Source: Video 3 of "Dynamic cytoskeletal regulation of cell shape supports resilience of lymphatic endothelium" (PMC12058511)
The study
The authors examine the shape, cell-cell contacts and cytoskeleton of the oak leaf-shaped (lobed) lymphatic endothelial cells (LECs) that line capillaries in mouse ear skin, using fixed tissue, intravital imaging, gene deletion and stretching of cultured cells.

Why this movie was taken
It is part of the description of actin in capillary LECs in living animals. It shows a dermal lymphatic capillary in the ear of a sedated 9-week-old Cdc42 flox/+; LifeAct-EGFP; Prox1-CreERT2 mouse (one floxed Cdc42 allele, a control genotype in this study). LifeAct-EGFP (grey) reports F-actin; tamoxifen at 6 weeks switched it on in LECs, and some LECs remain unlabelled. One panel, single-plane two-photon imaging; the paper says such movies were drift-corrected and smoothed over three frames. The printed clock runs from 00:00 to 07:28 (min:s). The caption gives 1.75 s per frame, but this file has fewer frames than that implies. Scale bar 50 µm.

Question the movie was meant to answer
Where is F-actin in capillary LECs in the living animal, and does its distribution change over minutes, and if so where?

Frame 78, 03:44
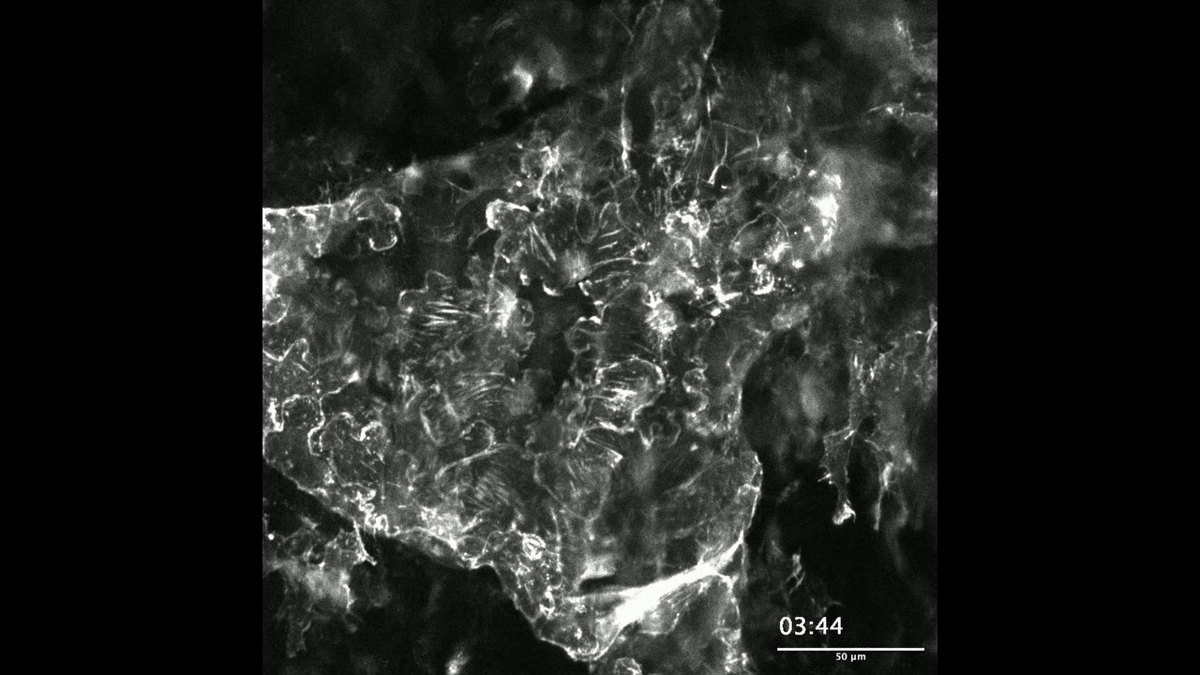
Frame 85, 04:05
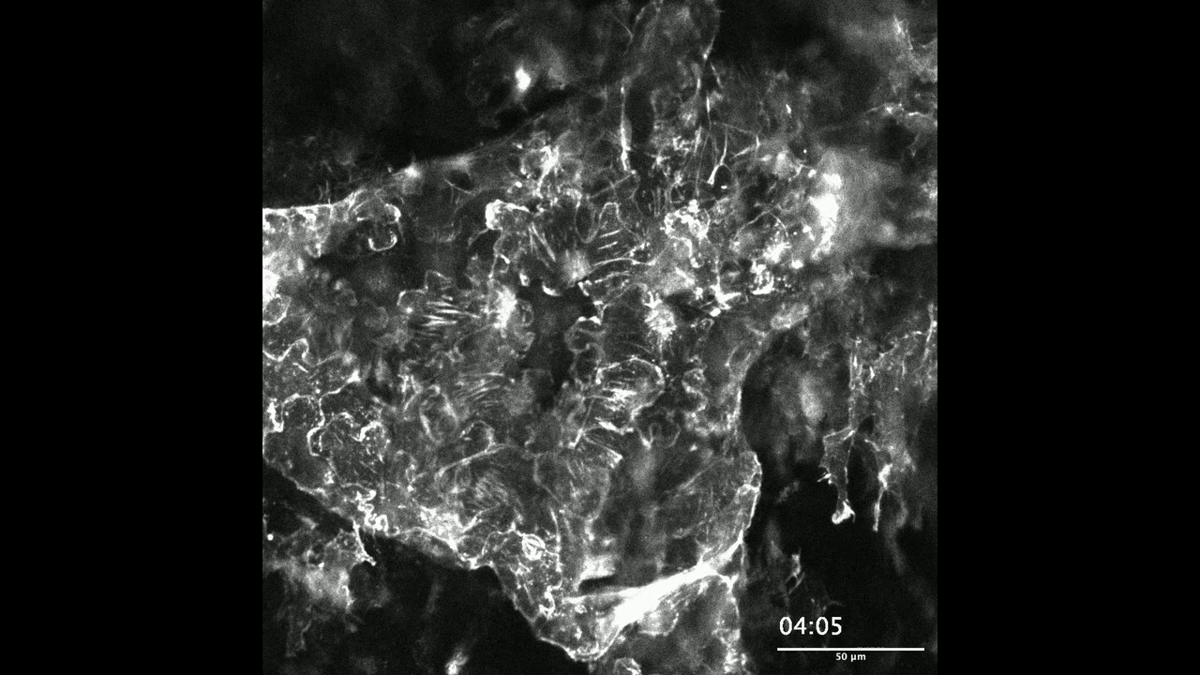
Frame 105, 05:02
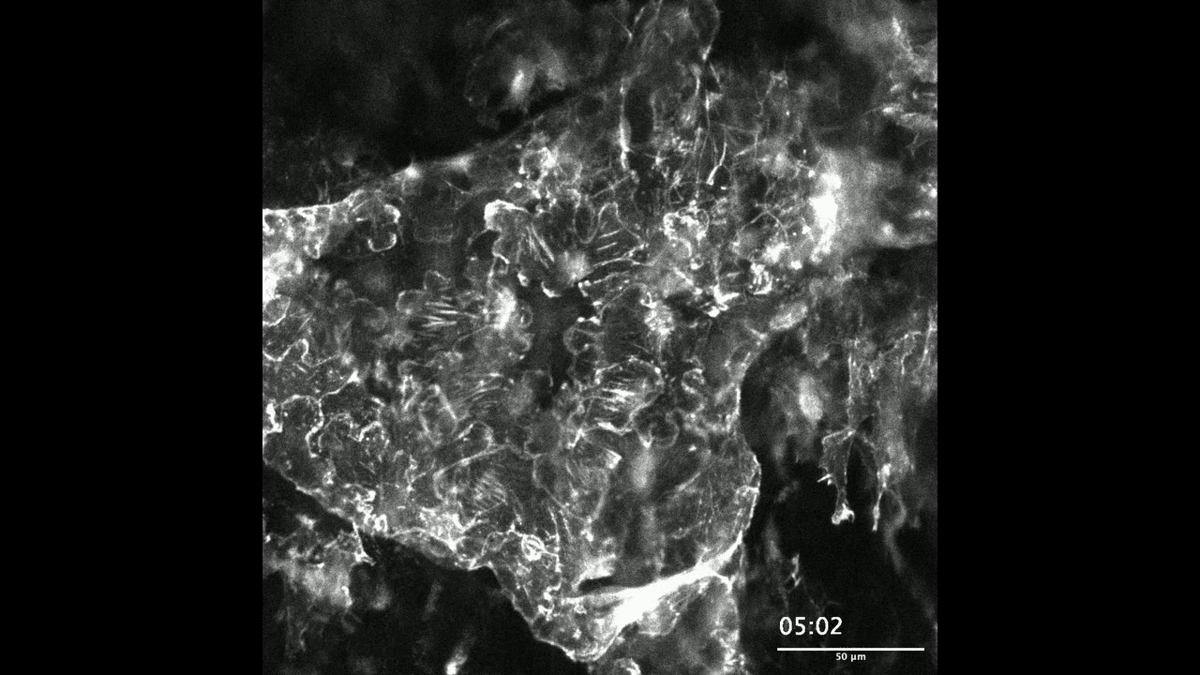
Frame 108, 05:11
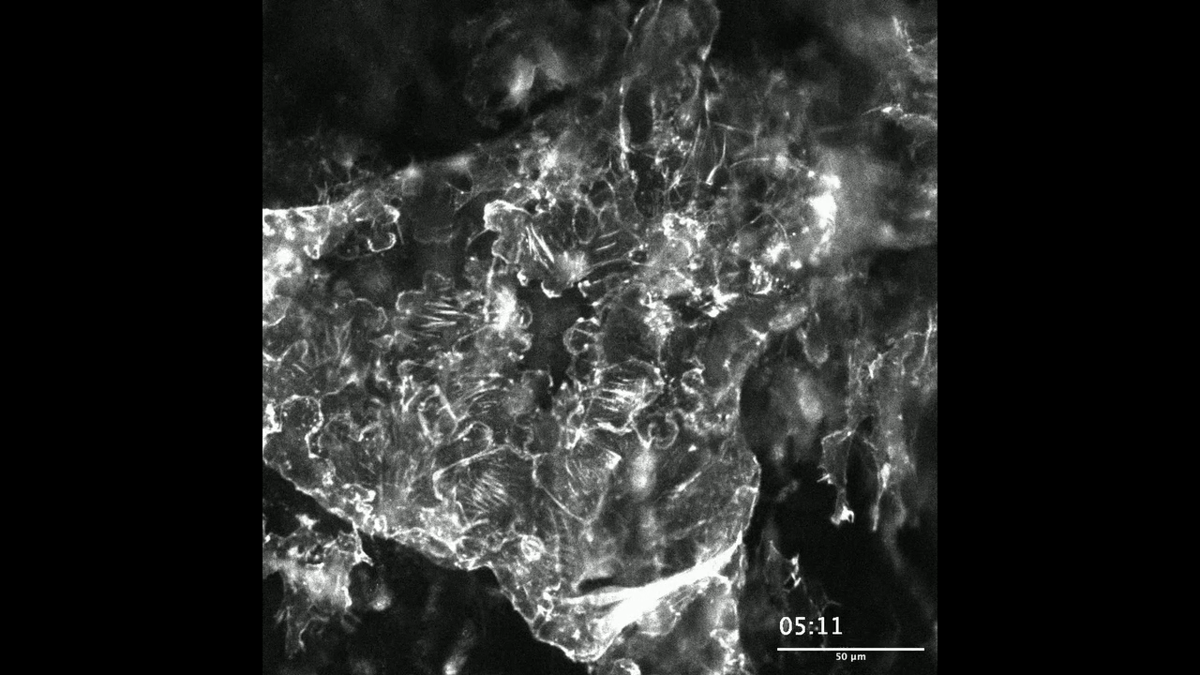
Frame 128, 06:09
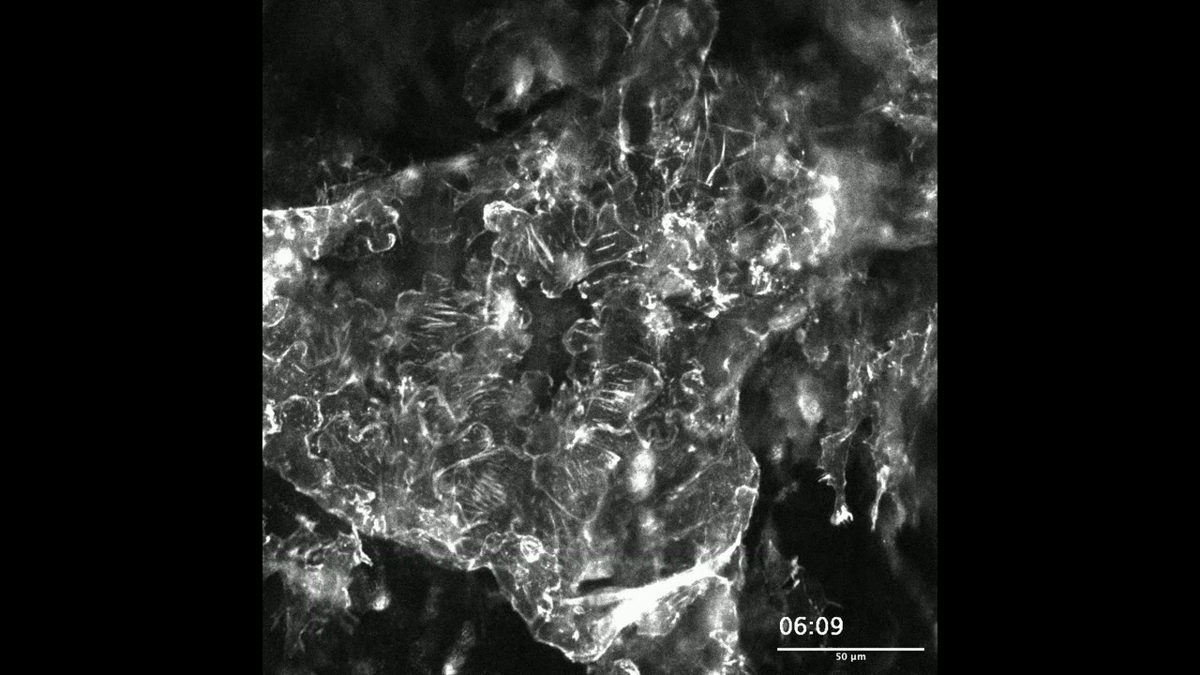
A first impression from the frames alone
A closed actin loop becomes a band and does not return after the depth rebound, while the bundles beside it do. Frames: the LEC margin forms a small closed loop for about the first four minutes. By 06:09 it is a bright band over a diffuse patch, although the adjacent bundles have resumed their earlier pattern and position. Inference: the neighbouring bundles act as a built-in depth reference, so this is one of the better candidates for real lobe or flap remodelling within a stable cell. Established knowledge: overlapping flaps between button-like junctions are thought to act as primary valves, so a flap folding, closing or changing overlap within minutes would matter functionally. Tilt of this margin relative to the bundles remains possible.

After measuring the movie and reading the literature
Actin loop changes when the imaged plane shifts
A 5-micrometre actin loop at the edge of one lymphatic capillary cell turns into a band, but its lasting change happens just as the imaged plane shifts, and the neighbouring actin bundles are too insensitive to depth to show that the cell edge itself moved.

The deciding test, a z-stack of this margin, does not exist, and the test that can be run came out against the finding. Lobe edges of capillary lymphatic endothelial cells carry F-actin that the source paper says remodels within a minute. The first reader proposed that one such edge changed shape within a cell whose neighbouring bundles prove that the plane had returned.

One loop in one recording does change. It is an open ring of about 5 um for four minutes and later a bright upper band over a diffuse patch. With sub-pixel drift correction, its lower/upper arm ratio is about 1.0-1.1 until frame 79, dips to 0.81 at 85-90, recovers to 0.98 at frame 96, then falls from 0.86 to 0.61 between frames 102 and 106 and stays near 0.6. That lasting fall coincides with the depth jump. An earlier step that I first saw at frames 80-82 was an error of whole-pixel registration.

The bundles cannot act as the depth reference. They never lost their pattern, and their contrast goes only from 0.51 to 0.53 of its starting value; across the jump they change 1.08-fold and the loop area 2.11-fold. The late surroundings resemble frames 68-78 more than the opening. Similar changes of arm ratio occur in 11-14% of neighbouring site pairs, as expected if many edges lie at slightly different depths.

Three results speak for some local activity. A spot at the top of the ring rises about sixfold and falls back within about a minute, a pulse matched by 0.2% of 542 sites. The loop's centre fills before the jump. After the jump the loop keeps diverging at a constant surround match. But the pulse reverses before the lasting change, was picked after being seen, and occurs while the whole field brightens. It is at most an ordinary ruffle; a link to the loop-to-band change is untested.

The paper reports this class of event: Fig. 3g shows stills matching an adjacent lobe, and junctional lamellipodia are known in blood endothelium. Figs 3 and 4 and Extended Data Figs 4, 5 and 12 do not show this loop. No independent movie tests it.

Verdict: mostly a plane shift, possibly with minor ruffling. Folding, closing or valve action is not shown.

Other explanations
1. Real local F-actin turnover or ruffling mixed with the plane shift (about 28%). FOR: a spot at the top of the ring rises from 11-12 (frames 70-74) to 71 (88-90) and returns to 15 (102), about 35 s at half height, and survives sub-pixel registration; 0.2% of 542 sites pulse as strongly; site changes from 74-79 to 85-91 do not resemble the depth-jump pattern (r -0.28, nearby -0.33). AGAINST: the pulse and arm-ratio dip reverse before the lasting change; the site was picked after seeing it; the whole field brightens at frames 72-88 (vessel 65 to 93, outside the vessel 48 to 72), so imaging conditions were not steady; control windows without a jump also correlate negatively (-0.38, -0.49).
2. Flap folding, closing or a change of overlap (about 5%). FOR: centre fills, one arm goes. AGAINST: tip and upper arm stay put; no membrane or VE-cadherin label.
3. Noise, bleaching or display artefact (about 2%). AGAINST: a uniform change cannot alter the arm ratio; lateral drift corrected.

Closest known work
PMC12058511 (source, passages opened): same movie, remodelling of an adjacent lobe border in Fig. 3g. Left as new: only the unreported appearance of this one loop and the depth jump.
PMC6119192 (passages opened): junction-based lamellipodia in zebrafish vessels, F-actin and VE-cadherin oscillating, median 6 min; same kind of edge actin dynamics, different vessel, species and context.
PMC5738342 (passages opened): intermittent junctional lamellipodia in LifeAct-EGFP HUVEC; culture, VEGF.
PMC7815704, PMC3480364 (abstract listings only): reviews or retinal LifeAct-EGFP.
Searches for live flap opening or closing gave no such report among the listed hits.

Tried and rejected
The arm-ratio step at frames 80-82, first taken as remodelling before the jump: rejected as a whole-pixel registration step. Bundles as depth ruler: rejected. A steady imaging window at 72-90: rejected, field brightens. Identity with the Fig. 3g lobe: rejected, different position. Phase-correlation registration failed for software reasons. Whole-patch persistence as capillary/collector test: does not discriminate. Some kymograph steps are whole-pixel corrections and were not read as biology.

